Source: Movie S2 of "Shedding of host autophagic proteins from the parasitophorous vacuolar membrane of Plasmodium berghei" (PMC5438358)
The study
The authors use live imaging of infected mouse liver and cultured cells to study how host autophagy proteins behave at the parasitophorous vacuolar membrane (PVM), which encloses the parasite, and at the tubovesicular network (TVN), an extension of the PVM into the host cytoplasm.

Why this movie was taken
It is an intravital recording from the exposed liver of an anaesthetised gfp-lc3 transgenic mouse, showing a proliferating schizont about 30 h after infection. Red is mCherry made by the parasite and marks its body; green is GFP-LC3, a host autophagy marker, which can be membrane-bound or free in the cytoplasm. Single merged panel. The white arrowhead marks a GFP-LC3-positive part of the TVN. The stated interval is 5 s, but the printed clock (min:s) runs from 00:00 to 28:34 over about 420 frames, nearer 4 s per frame. Scale bar 10 µm.

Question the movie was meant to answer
How do the distribution, shape and brightness of host GFP-LC3 around the parasite behave over about half an hour in the living liver?

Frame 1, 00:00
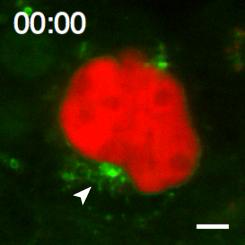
A *Plasmodium berghei* schizont is growing inside a hepatocyte in the living liver, about 30 h after infection. The mCherry-filled parasite is already about 40 µm across and lobed. Darker patches inside it probably mark nuclei or vacuoles that exclude mCherry. It lies within the PVM, which separates it from host cytoplasm and extends outward as the TVN. In ordinary autophagy, the host attaches LC3 to lipid on forming autophagosomes. Work in cultured cells shows that LC3 can also be attached directly to the PVM, a host defence that some parasites survive, with LC3-bearing membrane moving from the PVM into the TVN.

At this moment LC3 is concentrated unevenly around the parasite. The strongest accumulation sits in an indentation of the parasite surface, and a loose meshwork of small vesicles and tubules spreads from it into the host cytoplasm, the arrowed TVN. A smaller patch lies on the opposite side, while most of the boundary carries only a faint rim. Small LC3 rings farther away could be autophagosomes or other LC3-coated vesicles, in this cell or its neighbours. The intact, filled parasite shows no sign of being destroyed. The recording will test whether these LC3 membranes are stable or continually remodelled.

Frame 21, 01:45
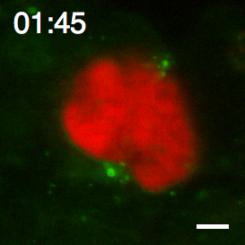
The host keeps its main LC3-bearing membranes in place over this interval. The TVN meshwork seems to shrink to one bright focus and a few puncta, but it was still complete at 01:40, with its dense cluster in the same indentation of the parasite. Within 5 s the parasite's mCherry, its margin and the distant LC3 ring faded too, so liver movement has probably shifted the optical section. Losing this much lipid-anchored LC3 so fast is unlikely.

Other levels show how three-dimensional the LC3 membrane is. At 00:35–00:40 the dense cluster gave way to a broad diffuse patch, while LC3 appeared over the lower lobe, at the parasite's far edge and in small patches along its flank, probably LC3-coated vesicles or PVM-TVN folds. At 01:15–01:25 the opposite patch was a compact focus although the TVN was dense. The faint rim seen earlier therefore may not represent the whole PVM.

The parasite's lobes and dark patches also returned by 01:30, so neither growth nor damage is evident. The steady pattern could still hide continual exchange of LC3 or membrane, and finer tubules cannot be followed reliably.

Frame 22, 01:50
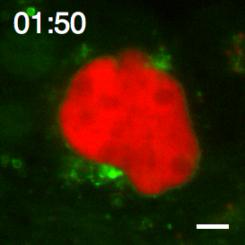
The host has kept its LC3-bearing TVN intact. Within 5 s the bright cluster is back in the same indentation of the parasite, with its vesicles and tubules again spreading into the host cytoplasm. The parasite's margin, its dark patches and the distant LC3 ring sharpen at the same moment, which supports the earlier reading that the liver had moved. Rebuilding this much membrane, or attaching LC3 to it again, would probably take longer.

The smaller patch on the opposite side showed compact puncta at the other depth and is a loose meshwork here. A third small patch lies beside a neighbouring lobe. LC3-positive membrane therefore probably extends from several sites and through depth, while most of the PVM still shows only a thin rim.

Some granules away from the parasite carry signal in both channels. They may be autofluorescent lysosomes, common in hepatocytes, so not every distant spot need be LC3. The schizont shows no growth or damage.

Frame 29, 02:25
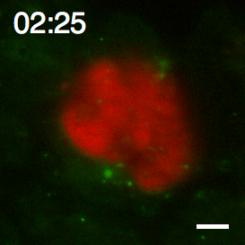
The host keeps its LC3-bearing TVN in the parasite's indentation, while the smaller patch on the opposite side changes form. That patch was a loose meshwork until 01:55, then became a compact bright focus that persisted to 02:20, even after the parasite's dark patches and the main TVN had returned to view. The same pairing of a compact focus with a dense TVN was seen at 01:15–01:25 and reversed by 01:50, so an intermediate depth is the likelier explanation. LC3-positive membrane gathering there, or a vesicle moving in, remains possible.

The simultaneous dimming of the parasite and TVN at 02:25 is probably another tissue shift, not LC3 loss. This plane seems to graze the schizont's lobed surface, where LC3 puncta and short streaks probably belong to PVM-TVN folds or adjacent host vesicles. The round focus in the indentation resembles the ring seen there at 02:00 and may be the same LC3-coated vesicle. The schizont shows no clear growth or damage.

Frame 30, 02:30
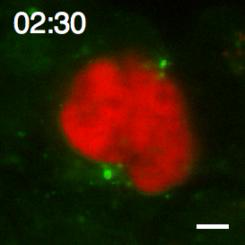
The host's LC3-bearing membranes hold their positions at both main sites. As the parasite's mCherry and margin recover within 5 s, the LC3 puncta and streaks over its surface drop out of view. This supports a tissue shift at 02:25 rather than loss of LC3 or of parasite contents.

The compact focus on the opposite side is bright again, with a weaker punctum between it and the parasite, so that LC3-rich body probably persisted through the dimming. The round focus in the indentation stays put in both planes, which suggests a sizeable vesicle or a dense TVN node. Faint LC3 signal links it toward the parasite, but a connection to the PVM is not resolved.

The surrounding meshwork has not fully returned. Pairing sparse TVN with a compact opposite focus resembles 01:45, which again ties the opposite patch's form to depth. Weak LC3 signal also persists in the parasite's dark cleft, possibly on infolded PVM. The schizont shows no growth or damage.

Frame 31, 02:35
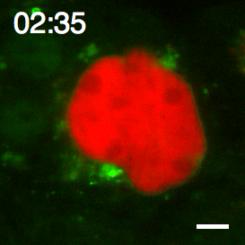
The host's LC3-bearing TVN is again a dense cluster in the parasite's indentation, with fainter meshwork spreading into the host cytoplasm. It reappears within 5 s, just as the schizont regains its sharp margin and round dark patches, so the liver has most likely returned to the earlier depth. The compact focus seen there at 02:30 may be part of the same LC3-rich membrane, cut at another level.

The opposite patch is a loose meshwork again, and the third patch beside the neighbouring lobe returns with it. This repeated pairing of form and depth means that real remodelling is not needed to explain the opposite patch.

The parasite's dark cleft has filled with mCherry, so it was probably a surface groove. The schizont's broader outline reflects a fuller cross-section rather than growth. A thin LC3 rim follows most of the schizont's margin, including its smooth flank, and small LC3 patches lie along the flank nearest the indentation. LC3 therefore covers much of the PVM weakly and is concentrated at particular sites.

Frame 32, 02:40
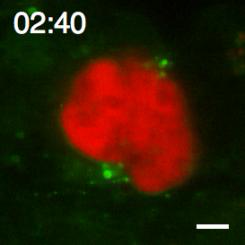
The host's LC3-bearing membranes have probably not changed; breathing or another liver movement has brought the 02:30 level back into view. The round focus in the indentation and the compact focus on the opposite side, with its weaker punctum nearer the parasite, both reappear where they were 10 s ago. The TVN meshwork and third patch fade together as the schizont dims and its margin softens. Both LC3-rich bodies therefore probably persisted while out of view at 02:35, each part of a larger three-dimensional membrane site.

A short row of small LC3 puncta runs beside the round focus toward the neighbouring parasite lobe. It could be a thin TVN tubule only partly in the section, or separate vesicles; continuity is not resolved. The schizont's clefts partly return, and weak LC3 signal again lies over the darker region near the indentation, which modestly supports LC3 on infolded PVM, though overlying vesicles remain possible. The smaller outline is no evidence of shrinkage or damage.

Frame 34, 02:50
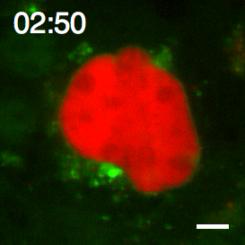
The host still holds its LC3-bearing TVN in the parasite's indentation. The dense cluster, the loose opposite meshwork and the third patch all return together by 02:45, along with the schizont's sharp margin, and remain at 02:50. This third repeat further supports stable membrane sites extending through depth.

The brightest LC3 node now lies about 2 µm nearer the neighbouring lobe than the round focus did at 02:40, so the two may be different parts of one cluster. Between 02:45 and 02:50 a short row of puncta at its outer edge becomes a looser group, and the opposite meshwork turns more diffuse. Vesicles may be moving, but the upper lobe also sharpens, so a slight change in depth could explain both.

The schizont's largest dark patches recur in place and span about 5–6 µm, which seems large for single nuclei at this stage; vacuoles or groups of nuclei are more likely. The parasite remains intact.

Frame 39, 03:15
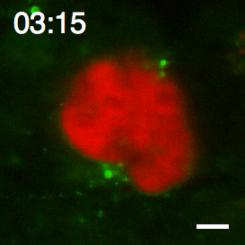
The host's LC3-bearing membranes appear to be steady; the liver has moved through several depths and ended near the 02:40 level. The TVN meshwork is dense at 02:55, sparse at 03:00, largely back by 03:10 and sparse again at 03:15, dimming each time with the schizont. The round focus in the indentation returns about 2 µm from the brightest node, so these are probably two parts of one cluster at different depths.

The 03:10 level is informative. The dense TVN and much of the parasite's sharp margin return, yet the opposite site keeps its compact focus, and the upper lobe and third patch stay weak. That intermediate section reproduces the combination seen at 01:15–01:25 and again at 02:15–02:20, which further supports depth over remodelling.

The weaker punctum beside the opposite focus also recurs at the parasite's edge, perhaps marking where LC3-rich membrane meets the PVM. Faint LC3 again lies over the reopened cleft. Nothing indicates damage to the schizont.

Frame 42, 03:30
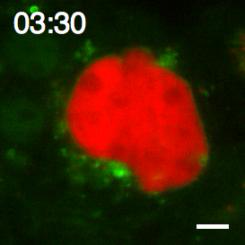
The host's LC3-bearing membrane shows its wider extent around the schizont again, as it did at 00:35–00:45. At 03:30, as the liver brings a fuller section into view, loose LC3 patches appear along the parasite's flank beside the indentation, the third patch becomes more prominent, and the TVN spreads along the surface. Weak LC3 spots also return at the far edge and over the lower lobe, where they lay at 00:35–00:45, so they probably mark lasting PVM folds or host vesicles at another depth rather than new recruitment.

The TVN returns at 03:20 and largely persists through the partial dimming at 03:25. The opposite site combines a bright focus with meshwork at 03:20, shows a compact focus at 03:25 and is diffuse at 03:30. That mixed form links the two shapes, strengthening the case for one body cut at different depths. Simultaneous changes in the schizont's margin and dark patches favour movement over rapid LC3 recruitment or parasite growth.

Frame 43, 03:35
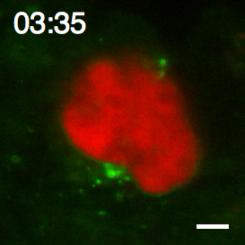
The host's densest LC3-bearing TVN persists in the parasite's indentation while the liver shifts again. The cluster stays bright and is more sharply resolved, even as the schizont's mCherry dims and its upper margin blurs, so this LC3-rich core spans the depths sampled here; at 00:40 a different level had cut past it and showed only a diffuse patch. The parasite's lower lobes keep a fairly crisp edge, suggesting that the section passes obliquely through it.

The opposite site is again a compact focus with a weaker punctum at the parasite's edge, while the third patch and flank patches disappear. This resembles the 03:10 combination, again favouring one membrane body cut at different levels over reorganisation within 5 s.

Around the core, the loose meshwork gives way to discrete puncta, some lying up to about 13 µm into the host cytoplasm. They could be separate LC3-coated vesicles or TVN tubules cut across; a single section cannot distinguish them. Weak LC3 signal recurs over the dark region near the indentation, and the schizont shows no clear damage.

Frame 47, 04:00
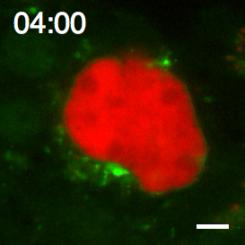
The host's LC3-bearing TVN probably includes a long, thin extension as well as its dense core. At 03:50 and 03:55, puncta that looked scattered at 03:35 line up in a beaded row running about 15 µm from the core into the host cytoplasm. A narrow TVN tubule with LC3-rich swellings would give this pattern. So would separate vesicles along a cytoskeletal track, and no continuous membrane is resolved between the beads.

By 04:00 the row is gone and loose meshwork fills the parasite's flank. The schizont's mCherry, margin and dark patches sharpen together, so liver movement has more likely brought in a fuller section than the tubule has broken down within 5 s. The core stays bright throughout, and at 04:00 it lies flattened along the indentation, consistent with LC3-rich membrane closely apposed to the PVM.

The opposite site keeps its bright focus while meshwork appears around it, again linking the two forms as one body. A thin LC3 rim returns on the smooth flank, and the parasite remains intact.

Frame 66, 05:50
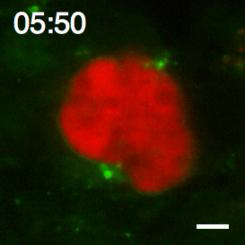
The host keeps its main LC3-bearing membranes for nearly two minutes without clear net gain or loss. By 05:35 the TVN core again lies flattened in the parasite's indentation with meshwork beside it, much as at 04:00. The round focus and sparse TVN at 05:50 accompany a dimmer schizont and reopened cleft, matching the earlier 02:40 level.

At 04:15 the 00:40 level returns: a diffuse LC3 patch replaces the bright core, confirming that the core has a limit in depth. The loop and small cluster over the lower lobe and the cluster at the far edge come back with it, probably on PVM folds or host vesicles above or below the parasite. Their return after more than three minutes suggests that these membranes are lasting.

The opposite site is less easily explained. Its compact focus at 04:00 is a larger, brighter patch at 04:55, although the schizont's section looks similar. LC3 membrane may have rearranged there, but a small tilt could do the same, and the focus is back at 05:50. The parasite shows no clear damage.

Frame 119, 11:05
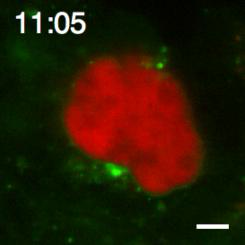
The host keeps its LC3-rich TVN core in place for another five minutes: it stays bright in the parasite's indentation from 07:10 to 11:05, in fuller and shallower sections alike. At matching depths, however, its GFP-LC3 is about 15% weaker relative to the diffuse nuclear pool than in the first five minutes. Modest loss of LC3 is possible; bleaching of membrane-held GFP, poorly replaced from the cytoplasm, would look the same.

The 11:05 section, with crisp lower lobes and a blurred upper margin, resembles 03:35. Again there are a dense core, a compact opposite focus with weaker signal at the parasite's edge, and hardly any third patch, so the overall architecture has probably changed little in over seven minutes.

Finer parts may be moving. Beside the opposite focus, puncta now form a short chain reaching about 5 µm from the parasite, perhaps a beaded TVN tubule or separate vesicles. At 09:25 and 10:10 the faint LC3 patch on the far lower lobe is visible again, having been seen at 00:40, 03:30 and 04:15; its absence at 08:45 and 11:05 therefore reflects depth, not recruitment.

The schizont shows no clear growth or damage.

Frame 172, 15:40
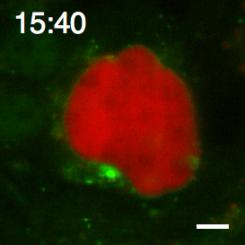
The host still keeps its TVN core rich in LC3 in the parasite's indentation after another four and a half minutes, with no further change relative to the diffuse nuclear LC3. LC3 membrane at two other sites comes and goes in opposite directions. The faint patch on the far lower lobe is present at 12:00, weak at 12:20, back by 12:40, weak at 13:40 and 14:25, and present again at 14:10 and 15:40; it looks like a ring about 3 µm wide at 14:10. Its repeated return to one place makes a passing vesicle unlikely, and an LC3-coated vesicle docked at the PVM or a PVM fold would fit better.

The opposite site is a loose meshwork at 12:00, visible again at 13:20–13:40, nearly absent at 15:20, back at 15:30 and faint at 15:40. Swings this quick, opposite to those of the lower-lobe patch and accompanied by changes in the schizont's upper lobe and dark patches, fit changes in depth or tilt better than local gain or loss of LC3.

The broader upper lobe is therefore not secure evidence of growth, and the schizont remains intact despite the LC3 around it.

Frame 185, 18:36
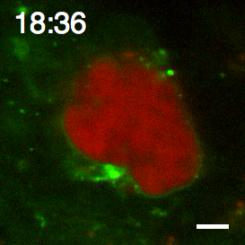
The host's LC3-bearing membrane at the opposite site persists, in and out of view. It returns within about 15 s of 15:40, holds to 16:15, vanishes by 16:30 as the schizont's upper lobe regains prominence, and is back at 16:35. The far lower-lobe patch does the reverse, absent from 15:55 to 16:10, broader at 16:30 and absent at 16:35. The two sites therefore probably lie at different depths, and a PVM fold or docked vesicle still fits the lower patch.

The record then skips two minutes, from 16:35 to 18:36. When it resumes, GFP-LC3 is about 1.4–1.5 times brighter at the TVN, on the PVM and in the diffuse nuclear pool alike, so the imaging settings probably changed. Relative to the nuclei the TVN core is unchanged, and its extra brightness is not evidence of new LC3.

By 18:36 the opposite site is a compact focus with weaker puncta, as at 11:05. The TVN core still fills the indentation and sends a streak about 10 µm into the host cytoplasm. A similar line at 15:55 favours an elongated tubule or membrane edge, though aligned vesicles remain possible. The mCherry continues a gradual fade, which is not evidence of parasite damage.

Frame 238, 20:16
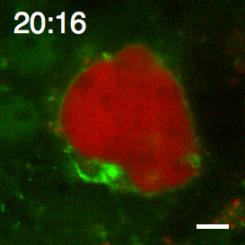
The host's LC3-bearing TVN now resolves as branched, tubule-like membrane, and one arm is gaining LC3. From 18:38 a hair-thin process about 11 µm long runs from the core into the host cytoplasm; it is clear again at 19:20 and 19:48 and out of view by 20:16. At 19:48 the core also splits into short branches. By 20:16 a curved strand joins the core to a patch on the parasite's flank, enclosing a dark space that could be host cytoplasm or a vacuole. Parts of this arc were visible between 18:58 and 19:32, so it was probably not built anew.

The outer end of the arc has brightened by about a third since 18:36–19:10, across the depths sampled, while the diffuse nuclear LC3 stays level. LC3, or membrane carrying it, has therefore probably moved into this arm. The continuous signal makes tubules likelier than the aligned vesicles I allowed earlier.

The thin process could have retracted, since tubules can move that fast. But the lower-lobe patches fade by 19:48 and partly return by 20:16, so a depth change is more plausible.

A ring about 3 µm wide sits at the parasite's far edge, fitting a docked vesicle or PVM fold. The LC3-lined schizont remains intact.

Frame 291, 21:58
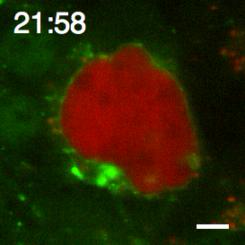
The host's LC3-bearing TVN keeps gathering LC3 in its outer arm while the arm's link to the core appears to thin. The curved strand is continuous with the core at 20:16, 20:28 and 20:40. From about 20:48 most sections show a gap, and the arm's end becomes a thick rod about 5 µm long, roughly 4 µm from a core of rounded lobes at 21:58. Yet at 21:56, only 2 s before, a strand still joins the two. Its weakest point stands about two-thirds as far above the cytoplasm as at 20:40, so a thinner, LC3-poor bridge fits better than fission. Some change of tilt may contribute.

The rod is brighter than the same end at 20:16 while the nuclear LC3 is level. A tubule may be drawing its LC3 membrane into fewer, thicker bodies, or receiving more from elsewhere in the TVN. In companion recordings of cultured cells, bleached LC3 on the TVN recovers little within two minutes while that on the PVM recovers mostly, so arrival with membrane is likelier than rapid exchange.

The hair-thin process, still about 11 µm long, shows at 20:28, 20:40, 21:50 and 21:56, when the lower-lobe patches fade, so its absences at 20:16 and 21:58 are due to depth. The schizont remains intact.

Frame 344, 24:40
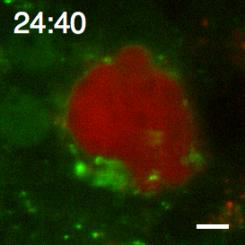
The host cell is probably seeing one TVN tubule retract while the rest of the network stays connected. The hair-thin process, about 11 µm long until 21:56, measures about 9 µm at 23:38, 8 µm at 23:46 and 6 µm at 24:20, looking thicker as it shortens, at roughly 2 µm per minute. Its root stays in view in these sections, and the lower-lobe patches are weak in them, so shortening explains this better than depth; tilting out of the section remains possible.

At 22:52 and 23:18 a beaded thread about 7 µm long runs from the rod along the parasite's flank, so the rod probably belongs to a tubule instead of being a free vesicle. By 24:20 the core sends a branch that nearly or actually reaches the rod. At matching depths the TVN's GFP-LC3 is now about a quarter to a third above its level just after the pause, relative to the nuclei, so LC3 is probably accumulating there.

The core's softening and the rod's change to a round focus at 24:40 resemble 22:52, favouring depth over LC3 loss. A patch about 5 µm wide overlaps the schizont's middle at 23:18 and 24:40 but not at 24:20, as it did at 00:40. It probably marks a deep PVM fold or host membrane above or below the parasite, which remains intact.

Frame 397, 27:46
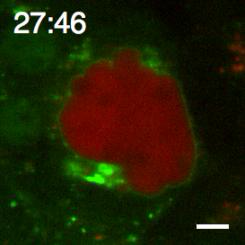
The host's LC3-bearing TVN is most likely a continuous three-dimensional network that has now lost its long thin process. A stub about 5–6 µm long remains at 24:42–24:44; by 25:30 no more than about 2 µm is left, and it stays absent at 26:08, 27:32 and 27:42 although the lower-lobe patches are again weak. This fits completed retraction.

From 25:30 to 26:08 a thin bridge about 4–5 µm long joins the outer body (the former rod) to the core in the parasite's indentation. It fades by 26:52 as LC3 returns at the parasite's far edge, while the thread along the flank, seen at 25:00, partly reappears; by 27:32 the bridge is back. Bridge and thread therefore probably leave the same body at different depths. The TVN's GFP-LC3 remains about a third above its post-pause level relative to the nuclei through 26:08, probably an underestimate because its brightest parts saturate.

The core keeps two bright bodies from 25:00 onward. At 27:46 the lower one tapers toward the outer body, now diffuse, and meshwork sharpens on both sides of the upper lobe. The thin LC3 rim and scalloped margin also sharpen, favouring another depth over new recruitment or parasite growth. The schizont remains intact.

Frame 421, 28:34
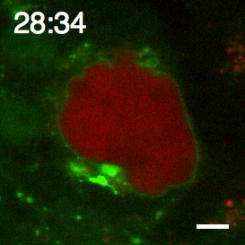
The host's LC3-bearing TVN may be extending a tubule as the recording ends, close to where the long process was rooted, while its main architecture holds. The lower body of the core carries a short, thick stub with a bright tip at 27:54, much the same at 28:08 and 28:18. From 28:26 the tip reaches farther in successive sections, and by 28:34 a thin process about 4–5 µm long, with a small swelling at its tip, extends into the host cytoplasm beside the neighbouring lobe. Its tip lies about 3 µm beyond the earlier stub. The schizont's upper lobe is similarly dim at 27:54 and 28:34, so real elongation is plausible, perhaps by pulling along the cytoskeleton. A tubule tilting into the section remains possible.

The outer body alternates between diffuse and compact within 8 s, and at 28:02 the far lower lobe changes with it, which again favours depth over repeated LC3 gain and loss.

Over half an hour, LC3 stays concentrated on the TVN and weak along most of the PVM. Relative to the diffuse nuclear pool, TVN LC3 dips slightly in the first ten minutes, then rises after the 18:36 restart. The schizont remains intact, so this LC3 association has not visibly led to its destruction.

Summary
A *Plasmodium berghei* schizont sits intact in a living hepatocyte, enclosed by the PVM, while host LC3 coats parts of the membrane around it. In other work, LC3 is attached directly to the PVM and LC3-bearing membrane moves into the TVN (PMC5995216). Here LC3 is already concentrated on the TVN in the parasite's indentation at 00:00, with smaller sites elsewhere and a weak PVM rim. Until 16:35, most rapid changes reverse together with the schizont's outline, and patches seen at 00:40 recur at 03:30, 04:15 and 12:40, so liver movement explains them better than remodelling. The TVN core dims by about 15% relative to the nuclei in the first ten minutes, then holds. The record skips from 16:35 to 18:36 and resumes with all GFP-LC3 about 1.5 times brighter, probably an imaging change. After that the TVN is clearly tubular. One arm steadily brightens into a thick body, an 11 µm process shortens from about 22:00 and is gone by 25:30, and a new short process appears by 28:34. TVN LC3 rises by about a quarter to a third relative to the nuclei by 23:00–26:00, so it has probably accumulated as well as consolidated. The schizont shows no clear growth or damage.

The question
The movie answers this partly. Distribution is clearest: LC3 stays concentrated in the indentation, with smaller sites opposite and beside the neighbouring lobe, and a weak rim elsewhere (00:00, 02:35, 18:36, 28:34). Shape changes over minutes, from meshwork and puncta (00:00, 03:35) to a branched core (19:48) and thick bodies (25:30, 28:34). The shortening process supports a dynamic TVN, but the gap in the curved strand is not a secure break, since a link is visible at 21:56. Brightness needs care: the jump at 18:36 affects TVN, PVM rim and nuclei alike and is not recruitment, and it also makes the rim look more continuous. At constant later settings and matching depths, TVN LC3 rises while nuclear LC3 does not, supporting accumulation; saturation and imperfect depth matching limit its size, and the match is poorest at the end. Exchange of LC3 molecules is not tested here.

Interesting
1. The TVN's LC3 membrane changes from fine meshwork to a few thick bodies, and one arm gains LC3 from about 19:45 while a thin process later retracts. Tubules may coalesce or draw membrane in, perhaps holding LC3 away from the PVM. Moderate confidence in the change, low in the function. Fast z-stacks with a PVM/TVN protein marker, then electron microscopy of the same cell, would test it.

2. The schizont's mCherry falls by more than half from 00:00 to 28:34, mostly from bleaching, probably, while TVN LC3 falls only slightly and then rises. In companion recordings of cultured cells, bleached LC3 recovers by about four-fifths on the PVM but only about a sixth on the TVN within two minutes. Delivery of LC3-bearing membrane is therefore likelier than rapid exchange with cytoplasmic LC3. Moderate confidence. Photoactivating LC3 on the PVM in the living liver would test it.

3. Faint, round, diffuse GFP-LC3 areas about 10 µm wide lie beside the parasite (02:35, 28:34) and are probably hepatocyte nuclei holding free LC3; one has a dark centre like a nucleolus. In the silkworm, the LC3 relative Atg8 leaves the nucleus when autophagy is induced (PMC8166822). These areas show no matching loss as the TVN gains LC3, so supply from them is only a guess. A DNA dye and photoactivatable LC3 could test both.

